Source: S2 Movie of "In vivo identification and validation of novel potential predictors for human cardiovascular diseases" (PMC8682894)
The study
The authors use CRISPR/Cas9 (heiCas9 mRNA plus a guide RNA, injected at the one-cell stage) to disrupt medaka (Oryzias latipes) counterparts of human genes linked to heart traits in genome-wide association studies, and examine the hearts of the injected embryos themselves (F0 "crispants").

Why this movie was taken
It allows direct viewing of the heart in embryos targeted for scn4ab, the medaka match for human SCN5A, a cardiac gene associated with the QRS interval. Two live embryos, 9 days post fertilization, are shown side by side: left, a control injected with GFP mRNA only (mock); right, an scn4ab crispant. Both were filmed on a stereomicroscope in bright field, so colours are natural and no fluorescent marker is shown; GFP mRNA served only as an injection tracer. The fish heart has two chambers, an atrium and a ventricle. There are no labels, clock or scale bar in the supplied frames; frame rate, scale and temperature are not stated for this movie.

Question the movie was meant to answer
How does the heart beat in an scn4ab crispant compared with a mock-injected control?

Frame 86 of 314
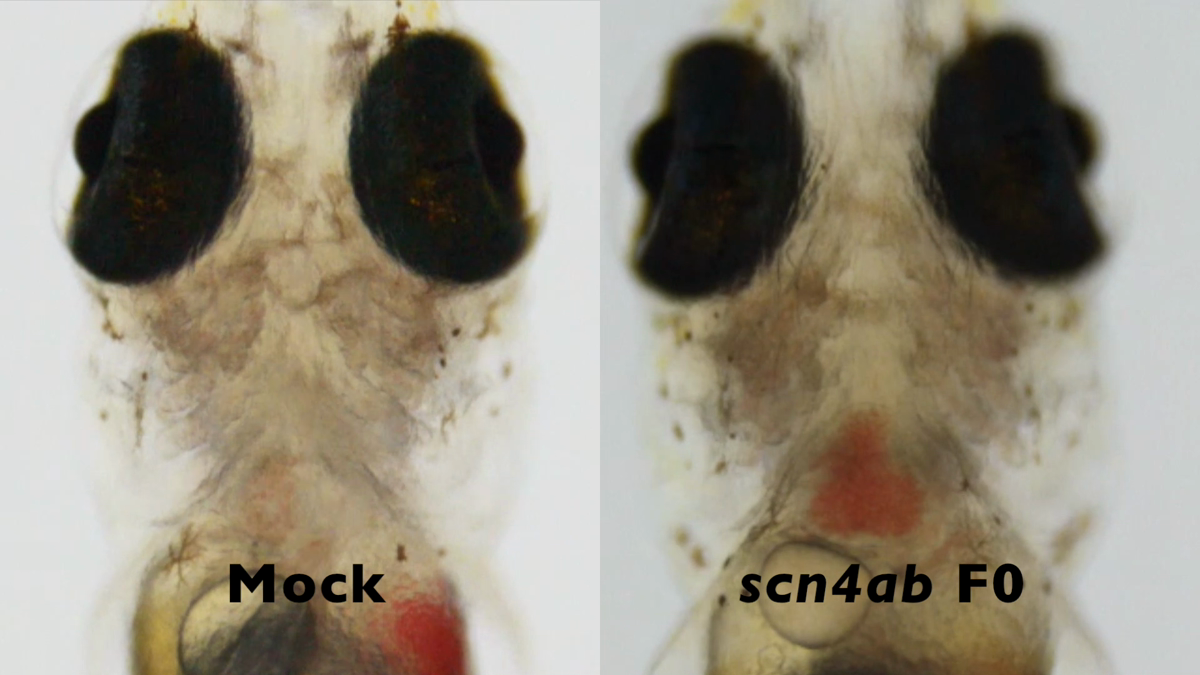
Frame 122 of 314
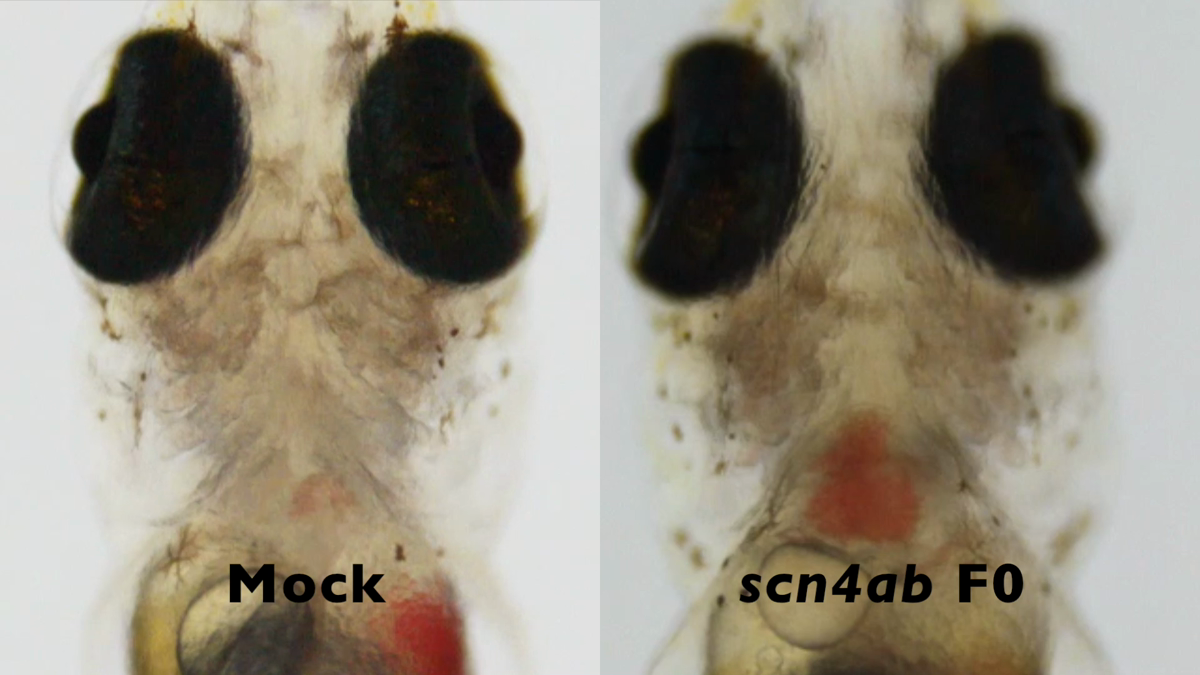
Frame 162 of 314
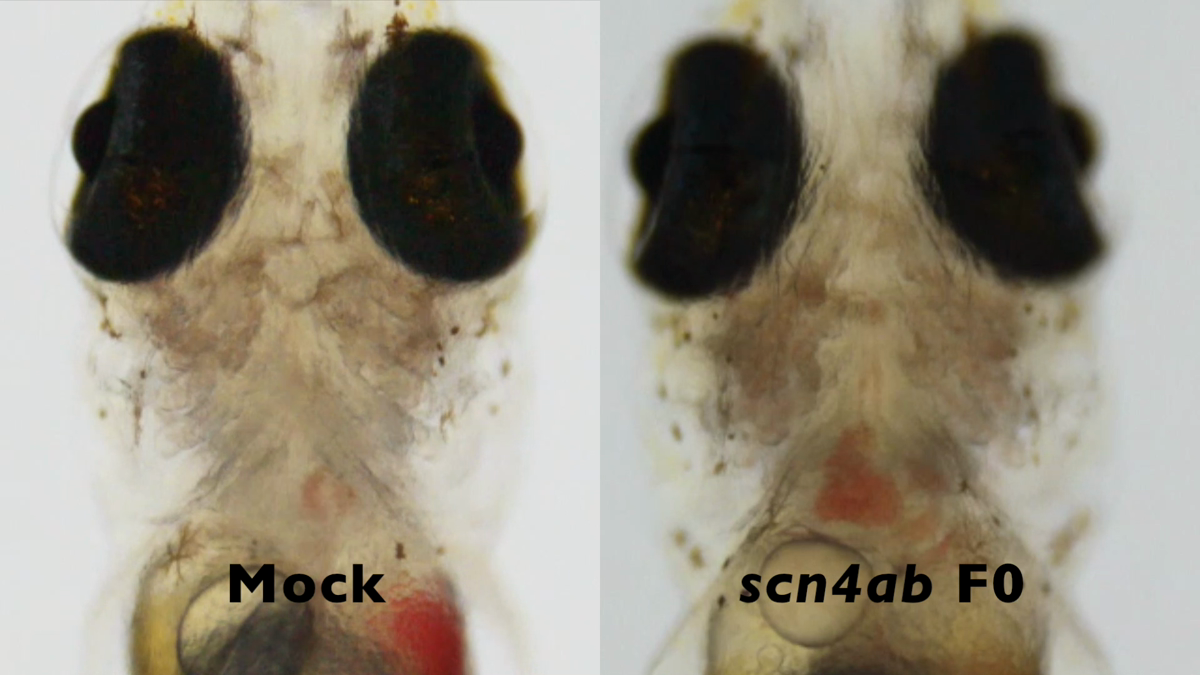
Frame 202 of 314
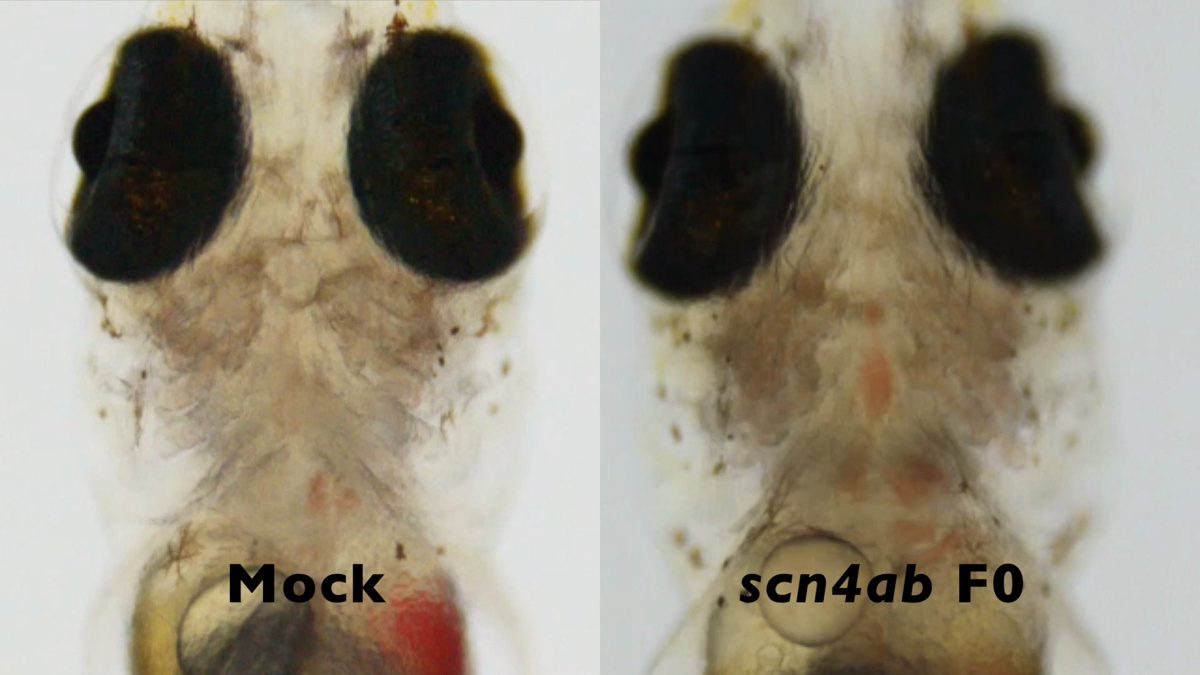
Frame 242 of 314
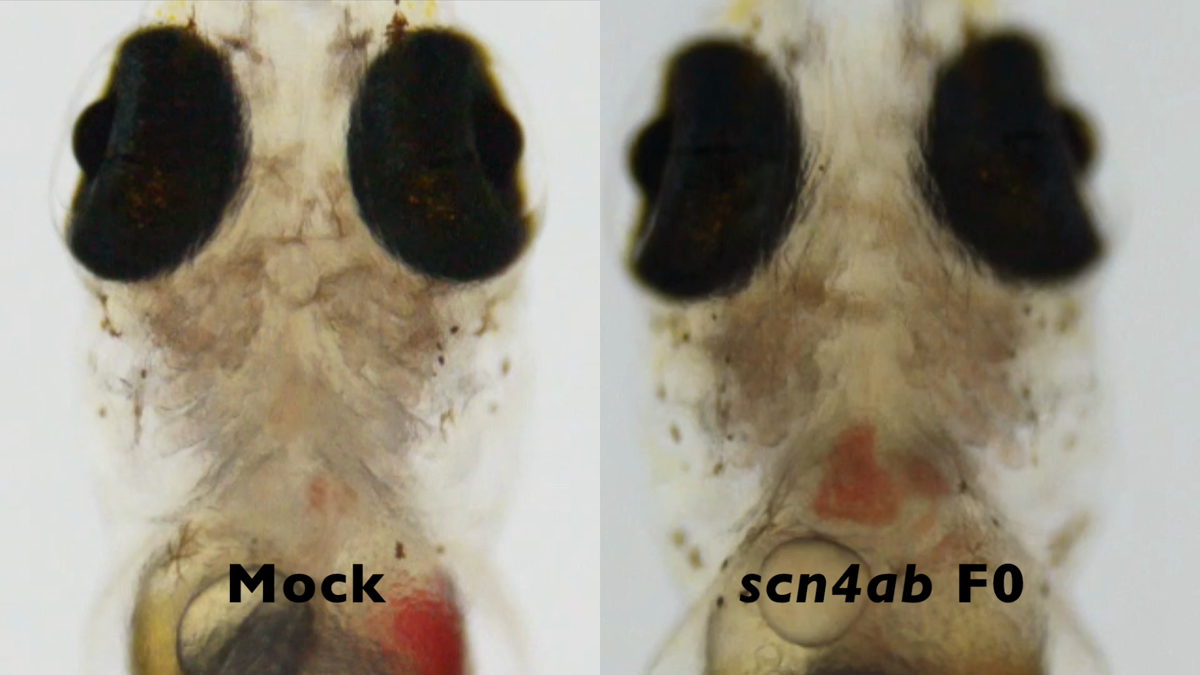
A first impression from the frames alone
Ventricular fullness does not predict when the crispant ventricle fires. Seen in frames: the first ejection (about frame 130) starts from the fullest ventricle after seven unanswered atrial beats. The second (about frame 190) starts from roughly 70% of that fullness after one dropped beat. From about frame 282 to 314 the ventricle again looks fuller than it did before the second ejection, yet it stays silent through several atrial beats. Inference: a simple stretch threshold or passive overfill trigger cannot explain both firing and silence. Time since the last beat does not explain it either, because the second ejection came after a short wait and later, longer waits failed. This favours marginal, near-random conduction, fluctuating excitability, or an irregular escape focus.

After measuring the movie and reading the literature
Being full is not enough to fire
In one medaka embryo targeted for a heart sodium-channel gene, the ventricle emptied only twice, from clearly different fill levels, and nine other atrial beats left it fuller than the lower of those levels without making it beat.

A ventricle denied its electrical signal keeps receiving blood from the atrium. Does it eventually beat because it is overfilled? In this one severe scn4ab crispant, being full is not enough. Whether fullness helps is left open, and the cause is untested: the film has no voltage signal and only two ejections.

The atrium keeps a steady clock of about 15.5 file frames through about 20 emptyings. The ventricle fills in steps and ejects only at frames 130 and 190, when the outflow tract reddens by 14.5 and 18.8 units; after the 15 other fully watched beats it rises by 0.62 or less. Before the first ejection the red area was about 9,700-9,900 pixels, before the second about 7,200 (73%), and by the silent end about 9,300. Nine of the 15 unanswered beats left the ventricle fuller than it was before the second ejection. The list holds at four colour-normalised thresholds, and width and height agree. Drift and lighting are too small to explain it.

Against the original title, the firing beats rank first and eleventh fullest of 17; fullness gives a rank advantage of 0.70 with p = 0.22, and none of the six least full beats fired. Fullness could be necessary, or simply stand in for recovery after an ejection. One silent beat also shows a 10.5% area dip without outflow, probably a threshold effect.

One count in the first note is wrong: the second ejection followed three unanswered atrial events, one in systole, not one. A rule that longer waits succeed fails here, since four cycles sufficed once and at least seven later did not. Ordinary electrical rules in which short waits work better, such as pause-dependent block (PMC8777586) or supernormal conduction (PMC11968411), remain open. Near-random conduction and an escape focus are equally untested; atrial phase cannot decide, since unrelated beats would agree this closely about 65% of the time.

The only other movie does not repeat it: F0 gives 20 atrial to 10 ventricular beats, F2 15 to 7, mock 20 to 20.

The paper reports beat skipping and labels this movie severe. Figures 3, 4, S4 and S5 show rates or editing gels, not filling or capture, and a reviewer asked for caution in diagnosing AV block by eye. What is left as new is a small measurement on a known kind of block.

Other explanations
1. Fixed sufficient stretch threshold: against it 9 of 15 unanswered beats exceeded the V2 level. Survives only if the threshold itself moved by about 30%. About 7%.
2. Fullness as a necessary but not sufficient condition, or one that raises the odds: NOT excluded. No beat fired in the six least full cases, and 0.70 rank advantage; but p = 0.22, and low fullness coincides with the first beats after an ejection, so refractoriness gives the same result. About 20%.
3. Firing only by time since last beat: a simple 'longer wait succeeds' rule is contradicted (4 cycles worked, 7 watched after V2 failed). Non-monotonic rules are not excluded: pause-dependent block, supernormal window or facilitation. The reader missed this. 
4. Marginal random conduction, or 5. independent escape focus: both compatible, neither tested; two events cannot separate 3, 4 and 5, which are all subtypes of the best explanation.
6. Artefact: drift and lighting too small; colour-normalised and geometric measures agree. About 3%. Area is only a proxy for volume; depth was not measured.
7. Hidden weak contractions on silent beats: outflow rises 0.62 or less in 15 of 15. Area falls 4.4% or less in 14 of 15; the exception is sample 51 (10.5%), where outflow fell and background-subtracted redness hardly changed (172 to 169), so I read it as a threshold effect, not proven. Small local twitches cannot be excluded at this sampling.

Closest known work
Nearest: PMC8682894 (source, opened): same embryo and same severe AV-block description. Left as new: fill level at each atrial beat, showing 9 of 15 unanswered beats above a level from which it had fired.
PMC8777586 (opened): human pause-dependent AV block attributed to sodium-channel inactivation in a long pause. Same: long waits need not restore conduction. Differs: adult human, His-Purkinje, no filling.
PMC11968411 (opened): human supernormal conduction in complete block; 11 conducted, 5 in the same window failed. Same: short interval may conduct when longer ones fail, inconsistently. Differs: paced heart, early window.
PMC10486563 (passages opened): donkey paroxysmal AV block, pauses up to about a minute, no regular escape rhythm. Same: prolonged ventricular silence. Differs: species, paroxysmal, filling not studied.
PMC10115947 (abstract only): balloon stretch of rabbit ventricle caused ectopic arrhythmias in 70%; shows stretch triggering is a real rival.
Ten searches found no fish paper relating fullness to capture. The zebrafish scn5a paper cited as reference 63 was not found open and was not read, so absence from print is not claimed.

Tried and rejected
Splice or repeated footage: 3-frame hold is a frame-rate conversion, no splice seen. Lighting, drift, threshold: rejected with colour-normalised and width/height measures. Last filling step as trigger: overlaps. Atrial timing change before firing: none resolved. Phase test for conduction: uninformative, about 65% chance agreement. Rank test for fullness: 0.70, p = 0.22, made me drop the wording 'does not predict'. Mock control: S2 mock chambers give 14-15 peaks each, consistent with 1:1; S1 mock 20 to 20, so the method sees regular beating where it exists. Absolute rates between panels not compared, as frame conversion differs. One script failed for memory. Noted, not pursued: V1 left 3501 px and V2 714 px, so the fuller ventricle emptied less completely, with similar area ejected (about 6,200-6,500 px).

